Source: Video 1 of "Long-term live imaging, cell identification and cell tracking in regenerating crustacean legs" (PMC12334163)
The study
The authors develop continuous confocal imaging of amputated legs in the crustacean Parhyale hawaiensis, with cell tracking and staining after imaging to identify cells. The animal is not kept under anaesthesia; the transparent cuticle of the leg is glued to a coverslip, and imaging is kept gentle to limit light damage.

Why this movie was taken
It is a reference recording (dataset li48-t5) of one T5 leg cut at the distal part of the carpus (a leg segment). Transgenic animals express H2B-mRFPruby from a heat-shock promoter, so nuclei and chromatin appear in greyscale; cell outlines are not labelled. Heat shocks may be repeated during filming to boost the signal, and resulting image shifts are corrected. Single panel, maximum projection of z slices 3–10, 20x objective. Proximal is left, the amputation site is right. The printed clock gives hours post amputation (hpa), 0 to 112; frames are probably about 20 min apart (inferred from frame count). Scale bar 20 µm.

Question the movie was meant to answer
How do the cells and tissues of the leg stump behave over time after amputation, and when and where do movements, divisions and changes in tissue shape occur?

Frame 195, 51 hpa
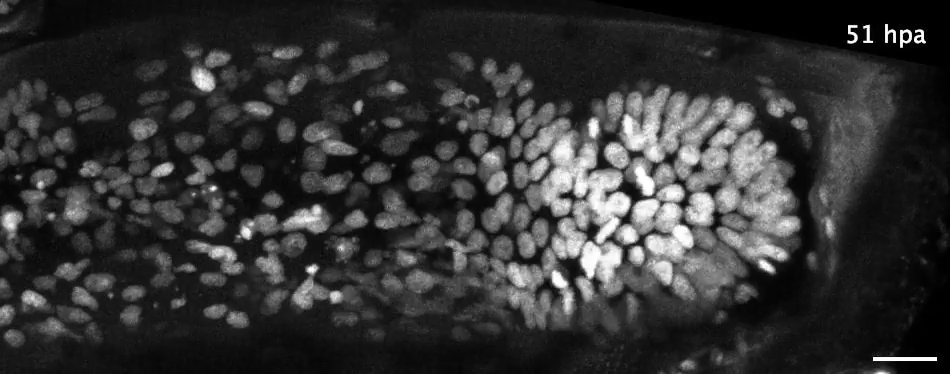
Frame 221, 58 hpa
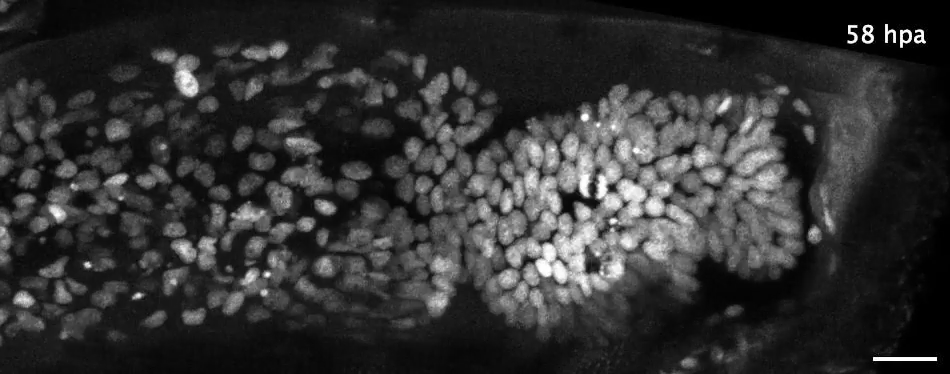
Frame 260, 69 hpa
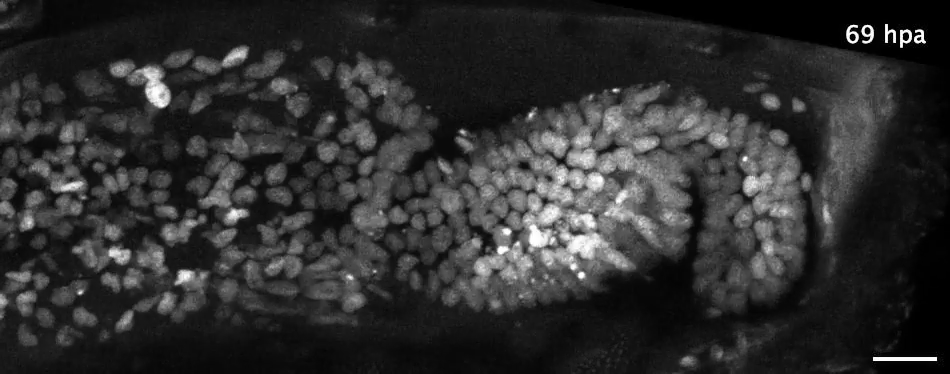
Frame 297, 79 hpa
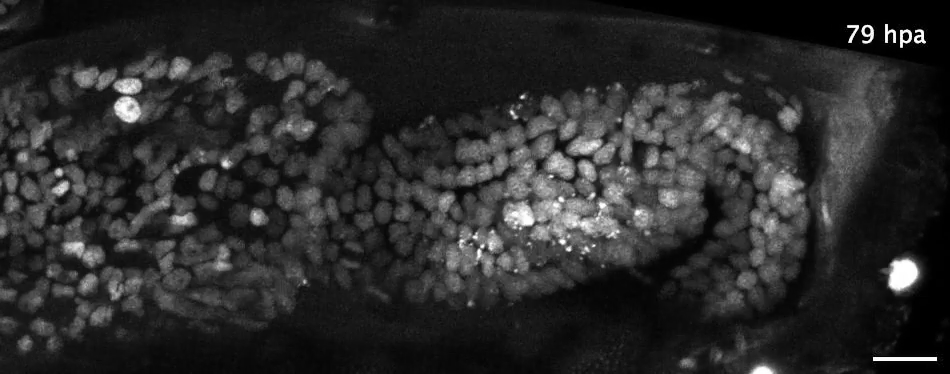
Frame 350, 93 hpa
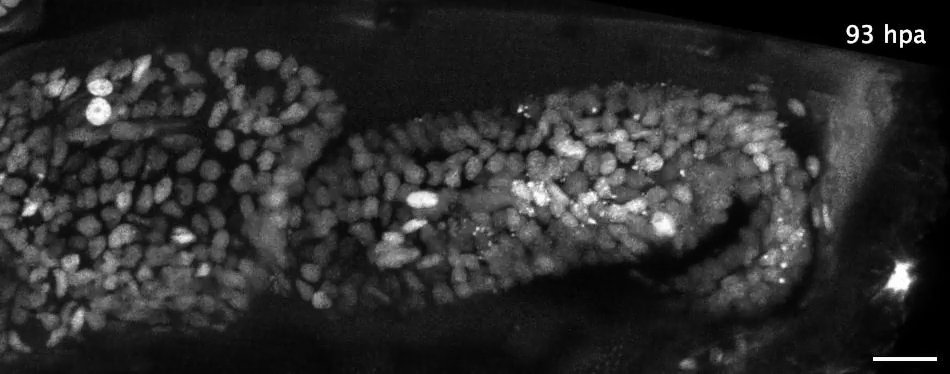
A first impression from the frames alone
The carpus between two landmarks shortens strongly: it compacts, or its cells pass into the bud. Seen: the notch retreats much farther than the bright flank nucleus. By eye from the contact sheets, their separation falls from roughly 120 µm at 47 hpa to about 70-75 µm by 83 hpa, then changes little. Rigid withdrawal of the stump would keep it constant. Inference: distal carpus cells compact, leave the projected slices, or are recruited across a moving notch, so the bud would grow partly by converting carpus tissue. The notes treat base retraction as one movement and do not separate these options.

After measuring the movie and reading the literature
Leg stump retracts by compressing lengthwise, not sliding
In two filmed shrimp-like crustacean legs regrowing inside their old shell, the old leg segment made room by shortening along its length to roughly half to 60%, its cells drawing closer together rather than the stump sliding back as a block.

The film is a flat projection of nuclei, so the force behind the movement, the tissue volume and losses in depth cannot be tested here. What can be tested is whether the stump slides, compresses, or feeds cells into the bud.

The first reader's observation is right. A bright flank nucleus and the notch at the bud base come together from 121 µm at 48 hpa to 74 µm at 83 hpa, then hold. The rest of the carpus agrees: 2,762 of 2,945 pairs among 132 followed nuclei end closer, all 13 windows contract, and the cumulative axial factor is 0.59 with little in-plane transverse change. The same pair test shows separation during the early stretch (only 61 of 675 closer) and near balance late (334 of 595). Synthetic contraction is recovered, a rigid shift reads zero, and shuffling removes the effect. Rigid withdrawal is excluded.

Video 2 repeats it: early stretch 1.22, then compression to 0.50 in 10 of 10 windows, 2,538 of 2,614 pairs closer. There the proximal carpus end is visible and moves little. Video 1's stronger proximal contraction does not repeat.

Passage into the bud is not needed to explain the shortening. On the upper side, 0 of 22 distal-carpus nuclei crossed once the boundary was sharp. That is a small census: flow-carried notch points lean toward some recruitment, one border nucleus is ambiguous, and the source's Fig. 7 shows two lineages spanning the boundary. Minor contribution stays open.

Evidence against plain packing also stands. Density did not rise, and counts fell; the material-line measure gives a weaker shortening of 0.77. Overlap, depth, missed detection or death may explain this; the source counts about seven apoptotic carpus nuclei per leg at three days. Weak contraction in Video 2 precedes its reported detachment, so scab release alone is not shown to be the trigger.

Most of the biology is in print. Alwes et al. 2016 reported retraction toward the body and carpus cells contributing to two segments. The source gives the same times, marks the boundary in Fig. 2, and shows carpus cells converging in Fig. 7. What remains is a measurement: in two legs the retraction is axial compression to about 0.5-0.6, after a smaller stretch. Cause is untested.

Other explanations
(1) Rigid withdrawal: predicts slope 0 and unchanged pair spacing; rejected by 13 of 13 and 10 of 10 contracting windows and by pair counts; <0.03.
(2) Cells crossing a moving notch into the bud as main cause: in an upper-side census after frame 215 (tracks of at least 25 frames, within 60 px of the notch height), 0 of 22 carpus nuclei starting 3-25 µm proximal crossed and 0 of 13 bud-side tracks crossed back; relative to the notch 1 of 22 moved more than 3 µm toward it and 6 of 22 away. Small numbers: 0 of 22 still allows up to about 13% crossing (inference, rule of three), tracks that break are missed, some bud-side tracks may be debris, and lower/deep sides were not censused. Contrary evidence: a mid-height border nucleus lies on the bud side of the rim later; a flow-carried notch point ends 12 px distal of the observed notch from frame 225, 32 px from frame 215 and 72 px from frame 190, which is the sign recruitment would give; Fig. 7 shows two lineages spanning the boundary. Main cause 0.05; some contribution, especially before frame 215, about 0.5.
(3) Loss from slices or death: cannot move followed nuclei together, but probably helps explain lost counts; source Fig. 2 supp. 2 shows about 7 (1-13) apoptotic carpus nuclei per leg at 3 days in fixed legs, a snapshot. Contributor 0.6, main cause 0.05.
(4) Tilt: would need about 53 degrees within a roughly 20 µm projection. Median nuclear x-width did fall, 6.6 to 5.3-5.9 µm, weaker than 0.59 and with y-width also varying; 0.03 as main cause.
(5) Flank nucleus as bad marker: locally carried points starting about 30 px distal end proximal to it, so it slips or local carrying drifts; the fit and pair tests do not use it.

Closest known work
Nearest: PMC5079749, Alwes et al. 2016 (opened, text passages; figures not viewed). Same: epidermis detaches and 'proximal, non-proliferating parts of the leg retract slowly towards the body wall, making space'; Fig. 7C is described as following proximal movement of four clones; carpus cells contribute to regenerated carpus and propodus; proximo-distal order roughly kept. Different: it treats retraction as proximal movement, and no strain of the carpus appears in the passages read. PMC12334163, the source (opened): same retraction and times, and Fig. 7 shows carpus cells converging. What is left as new: a measurement that retraction in two legs is axial compression to about 0.5-0.6, preceded by a smaller axial stretch. Searches returned no closer title or abstract; no other paper was opened.

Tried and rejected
A prior-free silhouette notch detector jumped into interior gaps and was discarded. Registration on scab-side and lower regions was unreliable (scab change, bright debris, near-blank area). Density as a compaction test came out against a rise and is limited by projection and a possible detector ceiling. Material lines gave a weaker shortening (0.77) than the affine fit (0.59); flow carrying drifts and mixes layers. Flow carrying of the notch leans toward some recruitment, the direct census does not (0 of 22). Bud strain used 9-21 tracks and is not interpreted. Two overlay tracks follow bright specks and were not used. Proximal bias of strain in Video 1 did not repeat in Video 2. Crossing on lower and deep sides cannot be tested without z.

